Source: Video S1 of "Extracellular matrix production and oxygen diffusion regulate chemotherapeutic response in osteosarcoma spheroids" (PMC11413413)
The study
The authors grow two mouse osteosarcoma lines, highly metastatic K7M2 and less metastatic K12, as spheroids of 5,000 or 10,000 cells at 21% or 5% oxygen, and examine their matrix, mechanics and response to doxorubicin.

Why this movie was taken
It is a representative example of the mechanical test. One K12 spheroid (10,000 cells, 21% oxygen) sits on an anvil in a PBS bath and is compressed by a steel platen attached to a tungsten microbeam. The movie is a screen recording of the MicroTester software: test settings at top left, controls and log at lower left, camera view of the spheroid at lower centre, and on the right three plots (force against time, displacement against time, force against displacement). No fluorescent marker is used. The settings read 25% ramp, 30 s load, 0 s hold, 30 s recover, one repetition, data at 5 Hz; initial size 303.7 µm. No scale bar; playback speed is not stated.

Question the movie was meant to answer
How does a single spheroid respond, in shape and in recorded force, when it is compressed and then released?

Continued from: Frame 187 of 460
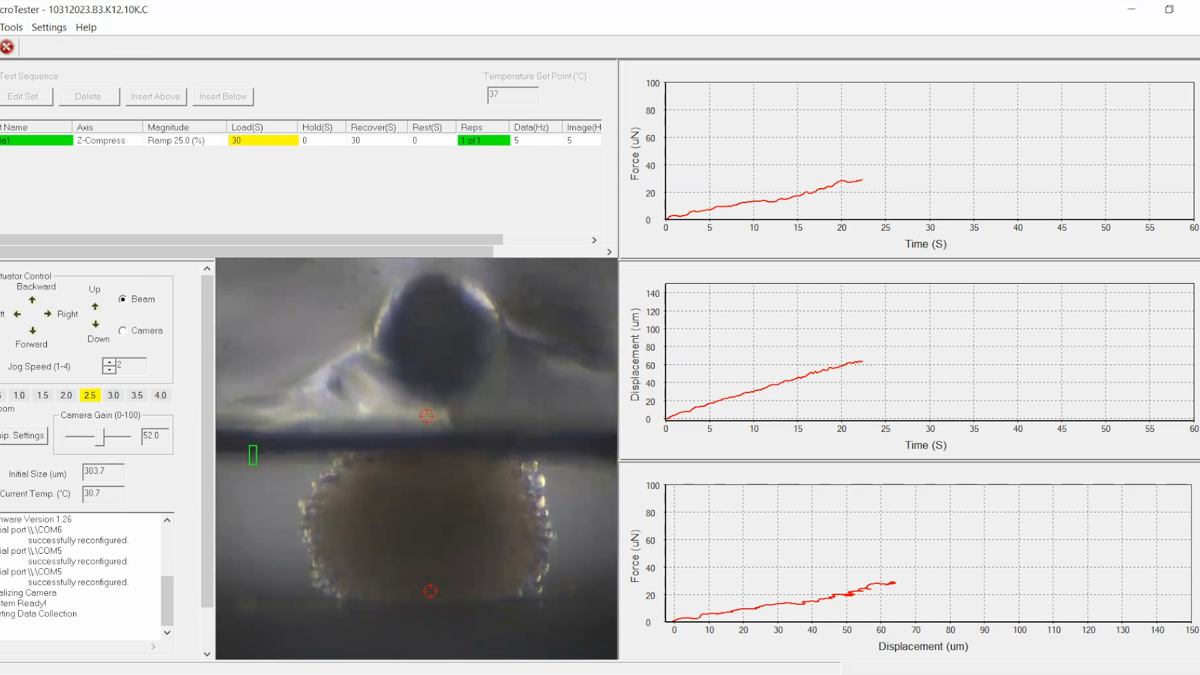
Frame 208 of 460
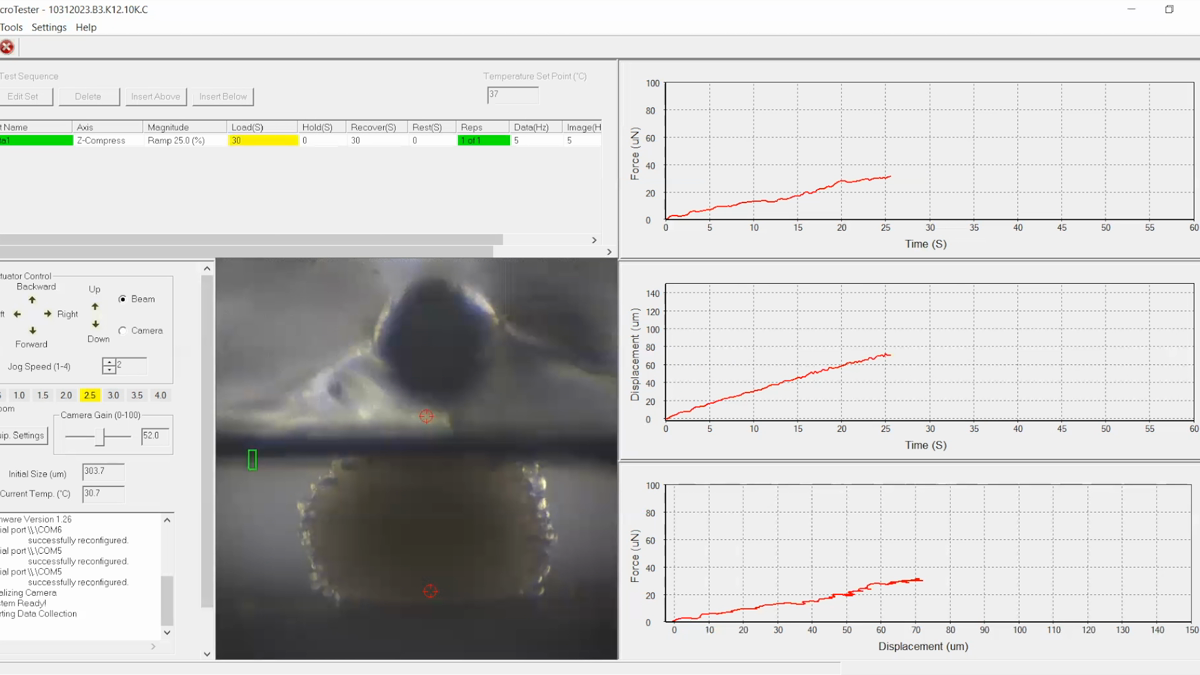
The spheroid keeps yielding without failing, and the stiffening has eased. By about 25.5 s it has shortened by roughly 71 µm, 23–24% of its height, and it pushes back with about 31 µN. The stall near 28–29 µN gave way to a slow climb. The latest 7 µm added only 2–3 µN, or 0.3–0.4 µN per µm, close to the rate early in the test. This weakens my reading of progressive stiffening: the rise between 13 and 20 s now looks more like a steeper stretch, partly exaggerated by tracking jitter.

Cell rearrangement or fluid draining may again be offsetting some of the added load, as expected of a viscoelastic tissue, but a single ramp cannot separate these from elasticity. Force has not dropped and the outline shows no tear, so the cohesive mass is probably intact.

The upper flank cells are pressed farther down and remain attached. The equator is now 4–5% wider than at rest, still well short of the 14% or so predicted for uniform, constant-volume deformation, whereas the base has spread by about 14%. The core also transmits less light than at rest, which would fit cells packing closer or tissue bulging along the viewing axis, though shading by the platen is not excluded.

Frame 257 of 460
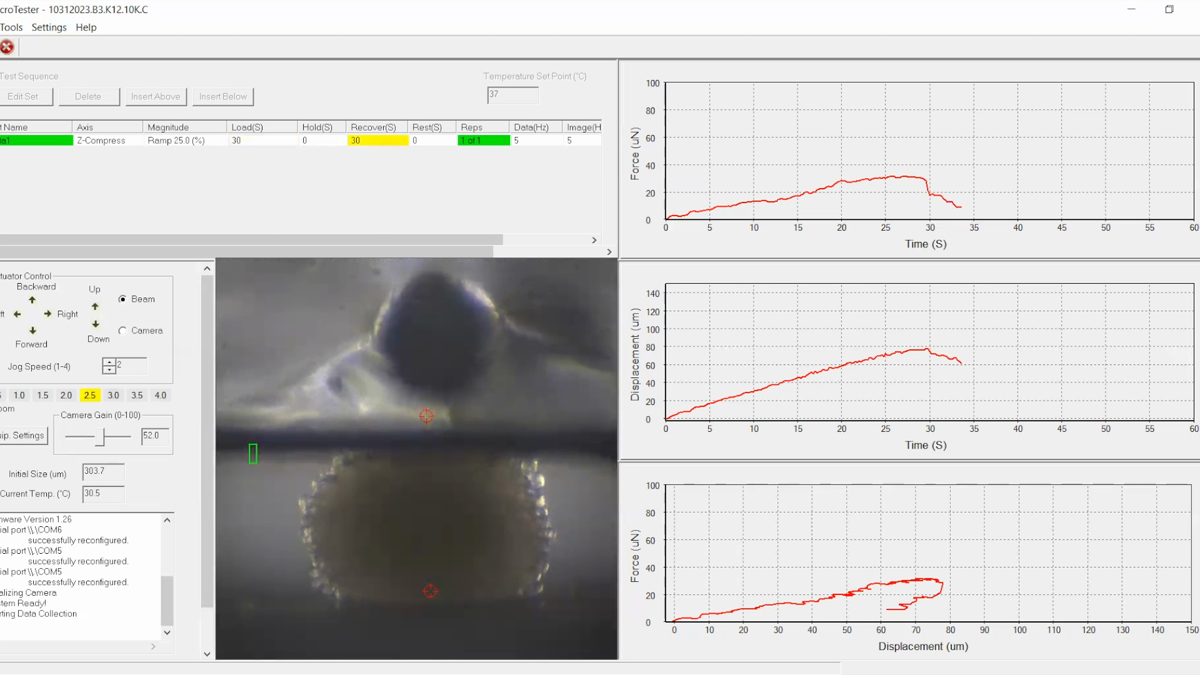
The spheroid passes its peak load and begins to regain height, but pushes back far less on release than it did on loading. Force flattens at about 31–32 µN and slips slightly even before maximum shortening, near 78 µm or 26% of its height, just before 30 s. Force then falls by about 11 µN within 0.8 s, starting before the platen has visibly moved and continuing as it jumps back about 5 µm, faster than the ramp. It holds near 18 µN for about a second before declining again. By about 33.5 s, shortening is near 62 µm and force about 9 µN, roughly a third of its loading value at that displacement.

Taken at face value, this hysteresis means that much of the loading work is not being returned. Cell sliding and fluid drainage probably dissipate it, whereas stretched adhesions, cell cortices and matrix drive recoil. The sudden drop implies about 2 µN per µm, roughly five times the loading average. Tissue that has already relaxed during loading can unload that steeply, but an actuator or tracking step at reversal could produce part of it.

The upper tissue follows the platen, with flank cells still attached and no visible tear, so the drop does not look like rupture. The equator bulged to about 5% at peak and is now drawing in again, to about 4%.

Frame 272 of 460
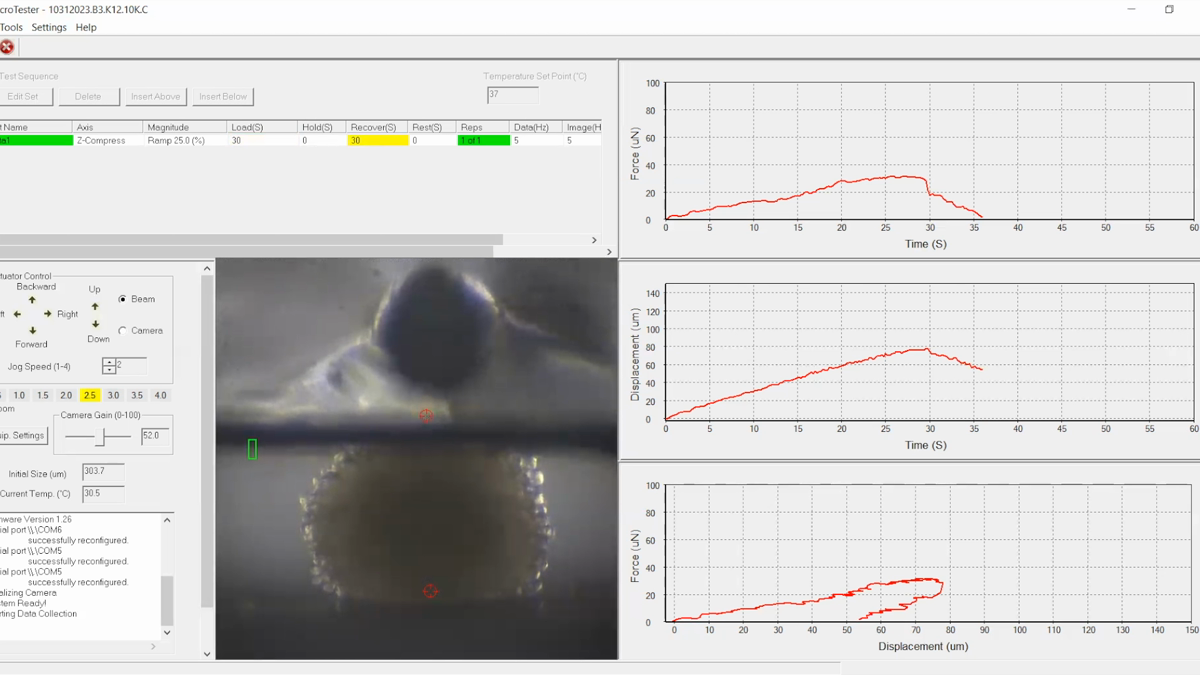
The spheroid has nearly stopped pushing back while still well short of its starting height. By about 36 s, force has fallen in small steps from 9 to about 2 µN as shortening eased from 62 to roughly 55 µm. That leaves it about 18% compressed, at a displacement where it resisted with over 20 µN during loading. From the curves, a little over a fifth of the loading work has been returned so far.

Taken at face value, the elastic tension stored in cortices, adhesions and matrix seems mostly spent. Because force keeps declining after the sudden drop, a brief tracking glitch cannot account for the whole hysteresis, though a force offset that persists still could.

The upper shoulders are emerging and rounding as the platen rises, and the tissue still appears to touch it. Adhesion to the platen might be pulling the top upward, lowering the net force. The flanks are also drawing in: the equator is down to about 3% above its resting width and the base is lifting from the anvil. The tissue is thus recovering its shape sideways as well as in height. Flank cells remain attached.

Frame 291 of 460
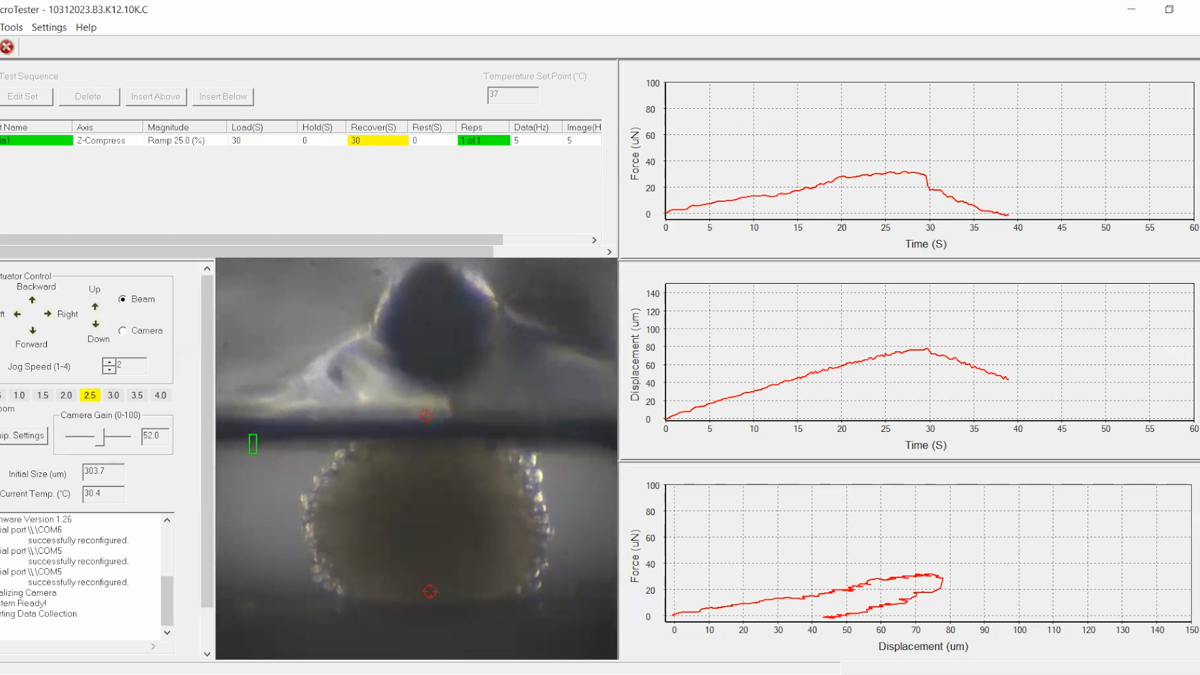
The spheroid has stopped pushing on the platen by about 38 s, while still shortened by roughly 48 µm, or 16%. By 39 s shortening is down to about 44 µm and force has passed slightly below zero, near −1 µN, where loading had required about 16–17 µN. On the recorded force, just over a fifth of the loading work has been returned, and no more is coming back.

Even so, the tissue still seems to reach the platen as it rises, and the rounded shoulders keep emerging at the top and just above the anvil. Height is therefore being regained without recorded push: slow recoil may be just keeping pace, or cells stuck to the platen may be drawn upward. The slight negative force would fit such adhesion, but fluid drag or a zero offset could also produce it, and the platen edge could hide a narrow gap.

Flank cells stay attached. The equator goes on narrowing in step with the regained height and is now about 2.5% wider than at rest, so the drum shape is relaxing back toward a ball.

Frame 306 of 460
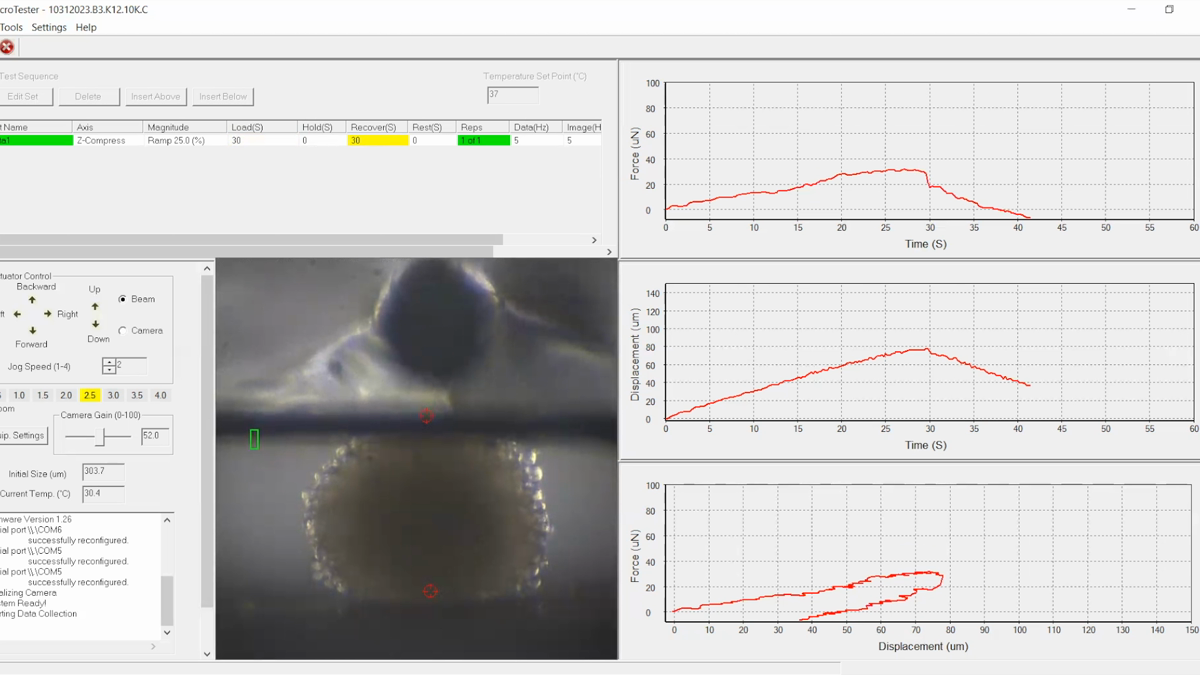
The spheroid now seems, on the force record, to be holding the platen back rather than pushing it away. Between about 39 and 41.5 s, shortening eased from 44 to roughly 37 µm (12% of its height), while force fell from about −1 to −6 µN.

This growing pull could come from cells or matrix adhering to the platen and being drawn upward. A fixed zero offset would not itself deepen, and fluid drag at this nearly steady speed should stay roughly constant. However, a tissue still losing compressive force on top of a shifted baseline would give the same trend, and baseline drift or tracking error remains possible. If adhesion is responsible, part of the height regained is being pulled back, not recovered.

The top still appears to meet the platen, and more of the rounded shoulders is exposed, so the contact patch may be shrinking. No neck or strand of stretched tissue is visible. Flank cells stay attached. The equator has drawn in to about 2% above its resting width, nearly the value it had at this height during loading, so the outline retraces its path closely while the force does not. Any fluid lost on loading has therefore not left the tissue measurably thinner at this stage.

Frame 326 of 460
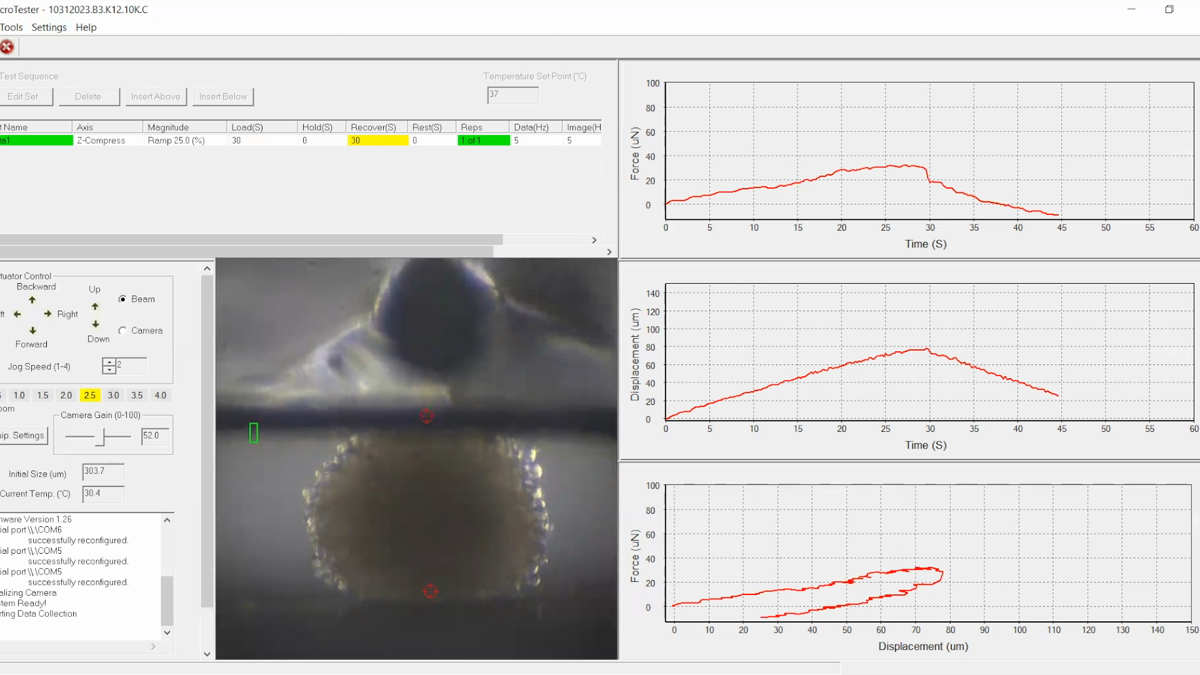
The spheroid still appears to be holding on to the rising platen, but the pull now grows more slowly. Between about 41.5 and 44.5 s, shortening eased from 37 to roughly 26 µm (8–9% of its height), while force went from about −6 to −9 µN. That is about 0.25 µN per µm, down from roughly 0.6–0.7, and the trace nearly flattens at the end.

If adhesion causes the pull, the slowing could mean that tissue recoil and returning fluid are coming closer to matching the platen, or that adhesive contacts are peeling or stretching viscously. There is no abrupt jump toward zero force, as sudden detachment would probably produce. Slow baseline drift, or compressive force fading out over a shifted baseline, could also make a smooth negative slope, so adhesion remains unproven.

The tissue still seems to meet both platen and anvil, and more of the rounded shoulders is exposed at both faces, with their cells attached. The equator has narrowed further, to about 1.5% above its resting width, so recovery shows in width as well as in height.

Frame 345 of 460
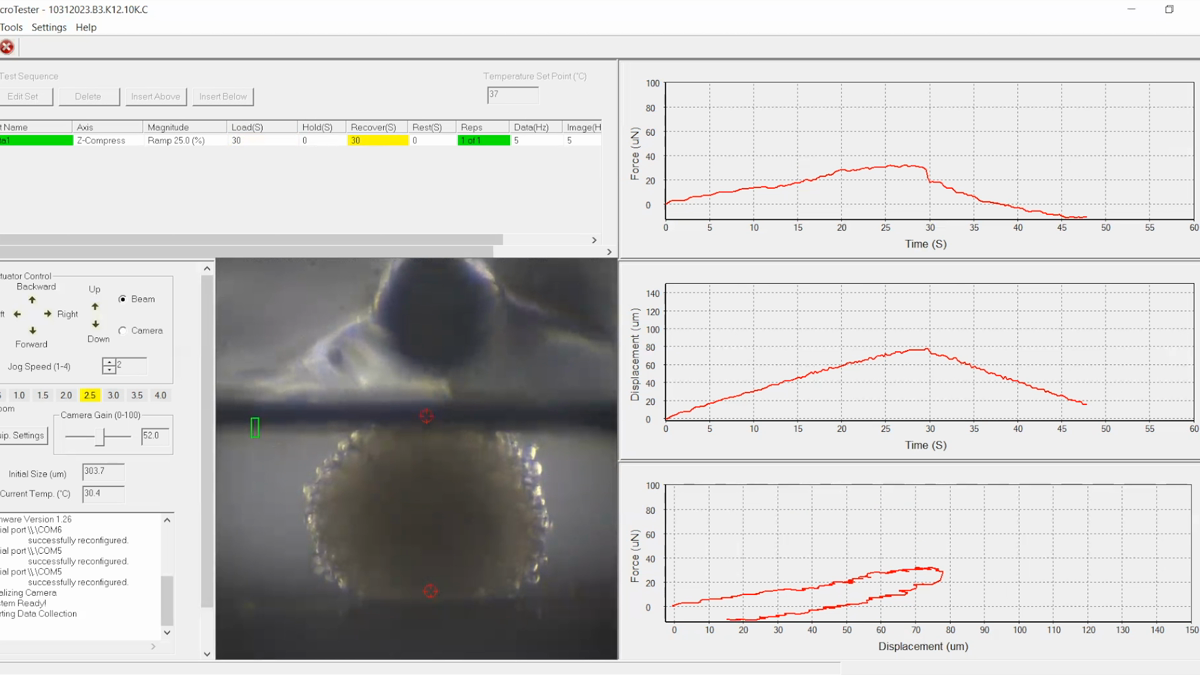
The spheroid is still regaining height, and its apparent pull on the platen has almost stopped growing. Between about 44.5 and 48 s, shortening eased from 26 to roughly 16 µm (about 5% of its height). Force fell to about −11 µN near 46 s and has stayed close to that since.

If adhesion causes the pull, a nearly steady force suggests that recoil, returning fluid and gradual peeling of cells from the platen now offset further stretching. The flat top is narrower as the shoulders round out, which fits a shrinking contact patch. A platen that had already come free would also read a constant force, however, so a shifted baseline of about −10 µN is a real alternative; it would be close in size to the abrupt drop at reversal. No gap is visible, but the platen edge could hide a thin one.

If contact persists, about four-fifths of the lost height is back, some perhaps by pulling. Flank cells stay attached. About four-fifths of the sideways bulge has gone too, leaving the equator only about 1% wider than at rest.

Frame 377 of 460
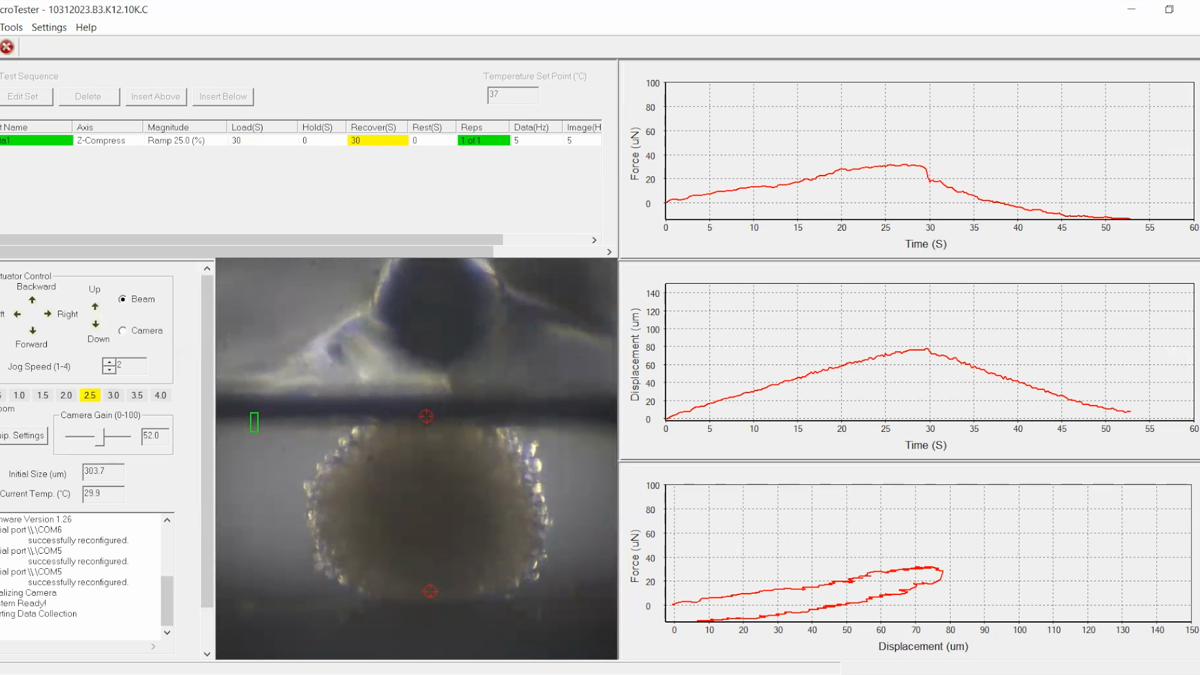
The spheroid has regained most of its height, and its apparent pull on the platen has deepened slightly instead of ending. Between about 48 and 53 s, shortening eased from 16 to roughly 8 µm (2–3% of its height), while force slipped from about −11 to −13 µN.

A platen that had come free with a fixed offset should not keep drifting, so continued contact gains slight support, though slow baseline drift would fit equally well. There is still no jump toward zero and no visible gap.

The platen's measured rise has slowed to about 1.6 µm/s from nearly 3. Any passive recoil or fluid return now has a little more time to keep pace, but the movie cannot separate either from cells being pulled upward. The shoulders are rounder above and below, and flank cells stay attached. The equator is within about 1% of its resting width, so the tissue has lost nearly all of its sideways bulge along with its flattening.

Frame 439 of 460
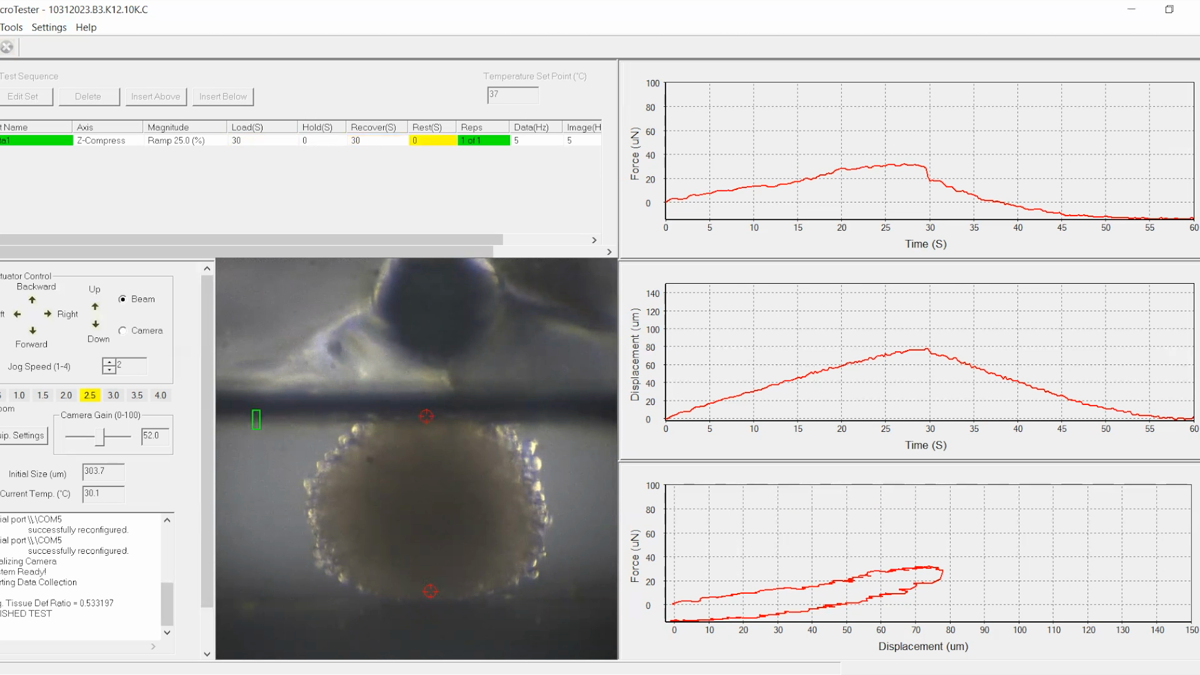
The spheroid ends the test close to its starting height and outline, but the recorded force does not return to zero. Between about 53 and 60 s, shortening eases from 8 µm to roughly 0, slowest at the end, while force stays near −13 µN. The log then reports the test finished.

Fluid drag should fade as the platen slows, so it cannot explain this steady reading. Stuck, viscoelastic tissue should also relax some of its pull. At the loading resistance of about 0.4 µN per µm, a 13 µN pull would stretch the tissue by about 30 µm. It would therefore have to be hiding a large permanent shortening, yet there is no neck, and the equator is within 1% of its resting width. A shifted baseline, perhaps begun by the drop of similar size at reversal, now looks likelier than adhesion, though neither is proved. The loop therefore stays open, and its area probably overstates dissipation.

The shoulders are rounded again, the flank cells remain attached and no tear or gap is visible. The cohesive mass survived about 26% compression, but without a freely detached spheroid, this regained height cannot be called fully elastic recovery.

